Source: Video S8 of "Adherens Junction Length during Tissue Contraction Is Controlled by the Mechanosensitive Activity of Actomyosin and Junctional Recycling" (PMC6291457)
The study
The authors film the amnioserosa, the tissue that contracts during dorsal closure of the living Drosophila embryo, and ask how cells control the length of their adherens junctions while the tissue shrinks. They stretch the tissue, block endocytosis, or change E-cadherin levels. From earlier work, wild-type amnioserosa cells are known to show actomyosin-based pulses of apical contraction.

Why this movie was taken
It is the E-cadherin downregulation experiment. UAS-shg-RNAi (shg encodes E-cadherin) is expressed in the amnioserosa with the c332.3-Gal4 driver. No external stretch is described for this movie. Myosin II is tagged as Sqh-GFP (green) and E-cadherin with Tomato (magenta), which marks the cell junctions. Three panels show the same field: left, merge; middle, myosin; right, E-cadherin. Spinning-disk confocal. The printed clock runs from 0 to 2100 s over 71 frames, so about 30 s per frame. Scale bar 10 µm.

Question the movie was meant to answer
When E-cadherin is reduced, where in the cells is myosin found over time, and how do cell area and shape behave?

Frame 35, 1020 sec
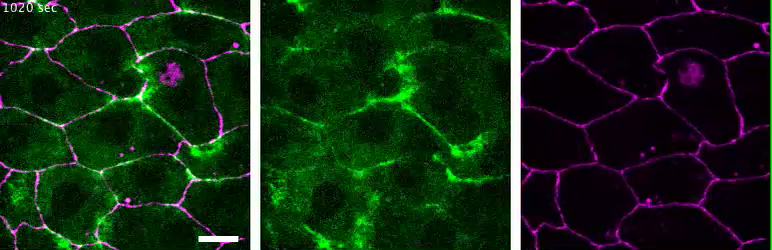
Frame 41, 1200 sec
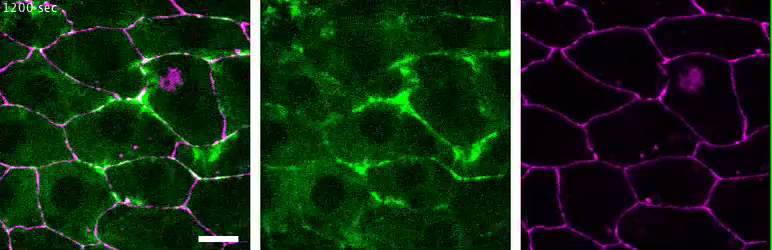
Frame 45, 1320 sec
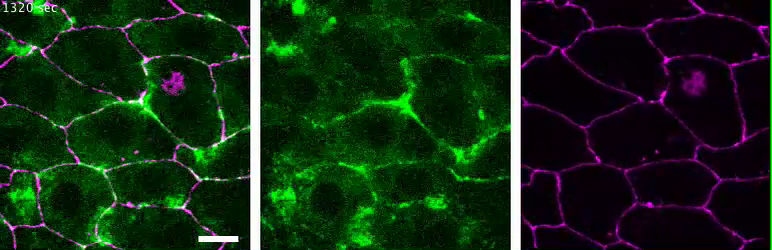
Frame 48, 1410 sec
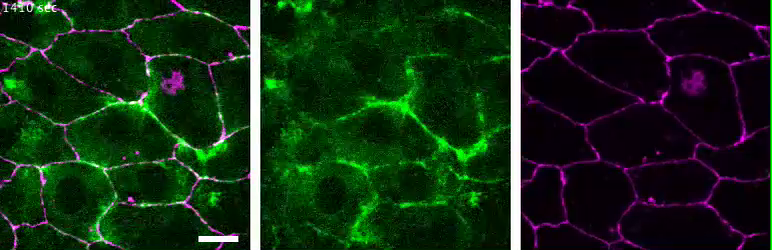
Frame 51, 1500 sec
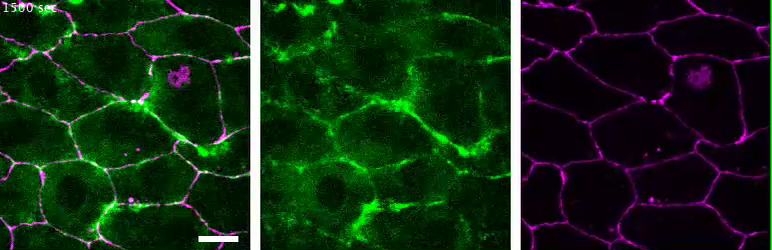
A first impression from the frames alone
The cabled junction shortens and stays short after its myosin recedes. The notes measure this contact at about 16 µm near 1020 s, 14 µm at 1500 s, 11.6 µm at 1800 s and about 12 µm at 1890 s, with no visible buckling. The cable then recedes, leaving only its upper part by 2070 s. The contact does not visibly spring back. An elastic junction should re-lengthen when its motors leave, so this looks like a ratchet: junction material removed or remodelled while shortened. That bears directly on the study's question about junction length. Shortening also ran across the 1320 s episode, when the lower half was almost empty, so local myosin density alone does not set the rate. Pressure from the neighbours, or the persistent upper-vertex pool, could instead hold the contact short.

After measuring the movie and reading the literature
Junction shortens, but no ratchet is shown
One contact between two fly embryo cells shortened by a quarter while staying straight, but its motor protein had only partly left when filming stopped and the same contact had lengthened earlier, so whether the shortening is locked in remains untested.

The test this finding needs, a contact followed after its myosin has gone, is not available. Of 12 traced contacts, 6 shortened by at least 20%, and in all 6 the myosin at the end is still above its level when shortening began. They stay short, but none tests a ratchet.

The shortening itself is real in the named contact. Five tracings agree on 16.1 µm at frame 31 and 11.7 at frame 61, ending at 11.9, with straightness near 0.98. Both vertices move inward. The stated recession is partial: the upper half barely changes, and the lower half is empty only for the last minute. An earlier lengthening of this contact, 15.3 to 17.0 µm, took about six minutes, so the film ends too soon, and the contact demonstrably can lengthen.

The reader also said shortening ran on while the lower half was empty at 1320 s. It slowed to about a third of the later speed and quickened when myosin returned. This is one episode. Across contacts, rate and myosin are not consistently related, which weakens my own myosin explanation. Neighbour shape is entangled too: both flanking cells shrink and the upper cell expands.

If shortening came from net removal of junction material, E-cadherin should fall. In this contact it does not; interior density rises nearly as conservation predicts. But that holds for the whole-contact total in only 3 of 6 shortened contacts, all sharing one vertex, and the other 3 lose 17-28%. I therefore claim it for one contact only. Balanced turnover, membrane loss and cause are untested.

Incomplete recovery also occurs in wild type (1 of 5 and 1 of 4 events recover more than half), whereas 15 of 17 recover with E-cadherin overexpression; counts are coarse.

The source paper plots myosin distribution and cell areas for the RNAi, not contact lengths, but already reports straight contacts shortening and myosin accompanying it. Its wild-type fit gives almost no removal near straightness 1, while this RNAi contact's path shortened at about 0.019 per minute; one contact cannot challenge that fit. Ratchets and E-cadherin endocytosis are reviewed in PMC8061695. What remains is a small lead from one contact in compressed video, and an untested interpretation.

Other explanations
1. Ratchet by junction removal (the reader's), about 0.15. For: plateau 11.7-12.0 µm for 5 min without ruffling; 3 of 6 shortened contacts do lose E-cadherin, 17-28%. Against, in this contact: E-cadherin is retained, it lengthened earlier, myosin mostly remains.
2. Slow viscoelastic relaxation, film too short, about 0.1. For: the earlier lengthening took about 6 min, the emptied lower half lasts 1 min. Untested.
3. Neighbour-driven geometry, own myosin incidental, about 0.1. For: area correlations and the weak myosin-rate relation. Against: one slow-then-fast episode matching lower myosin.
4. Measurement artefact, <0.03. Against: five tracings agree; drift cannot alter an internal length. Bleed-through unlikely: in f13-31 myosin about doubled with raw E-cadherin density at 35-37, though a profile-based check gave rho 0.46, p 0.05 between the two, so a small contribution is not excluded.

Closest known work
Nearest: PMC6291457 (opened; source). Same tissue and method; contacts shorten at constant straightness, myosin accompanies shortening, removal attributed to endocytosis. Left as new: the time course of one RNAi contact and its E-cadherin bookkeeping.
PMC8061695 (opened at search terms): reviews ratchets, thresholds and E-cadherin endocytosis during junction shortening; the reader's concept is known.
PMC3817131 (opened at search terms): junction protein totals on elongating amnioserosa contacts at gastrulation; opposite length change, earlier stage.
PMC6258672 and PMC9209458 (abstracts only): load and E-cadherin levels in axis elongation; E-cadherin loss at shortening junctions without Pak3.

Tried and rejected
First watershed trapped one label in a bright nucleus; redone. First E-cadherin script failed; rerun. Single-tracing rises at f43-45 (0.6 µm) and f63-68 (0.8 µm) dropped: only 0-0.3 µm across methods. A general myosin-rate law rejected. A general E-cadherin conservation rule rejected: 3 of 6. Conservation over f1-31 in this contact rejected: slopes -1.3 to -3, method-dependent. Uncorrected profile density gives a weaker slope, -0.66. mmc5 events dropped for tracking failure.

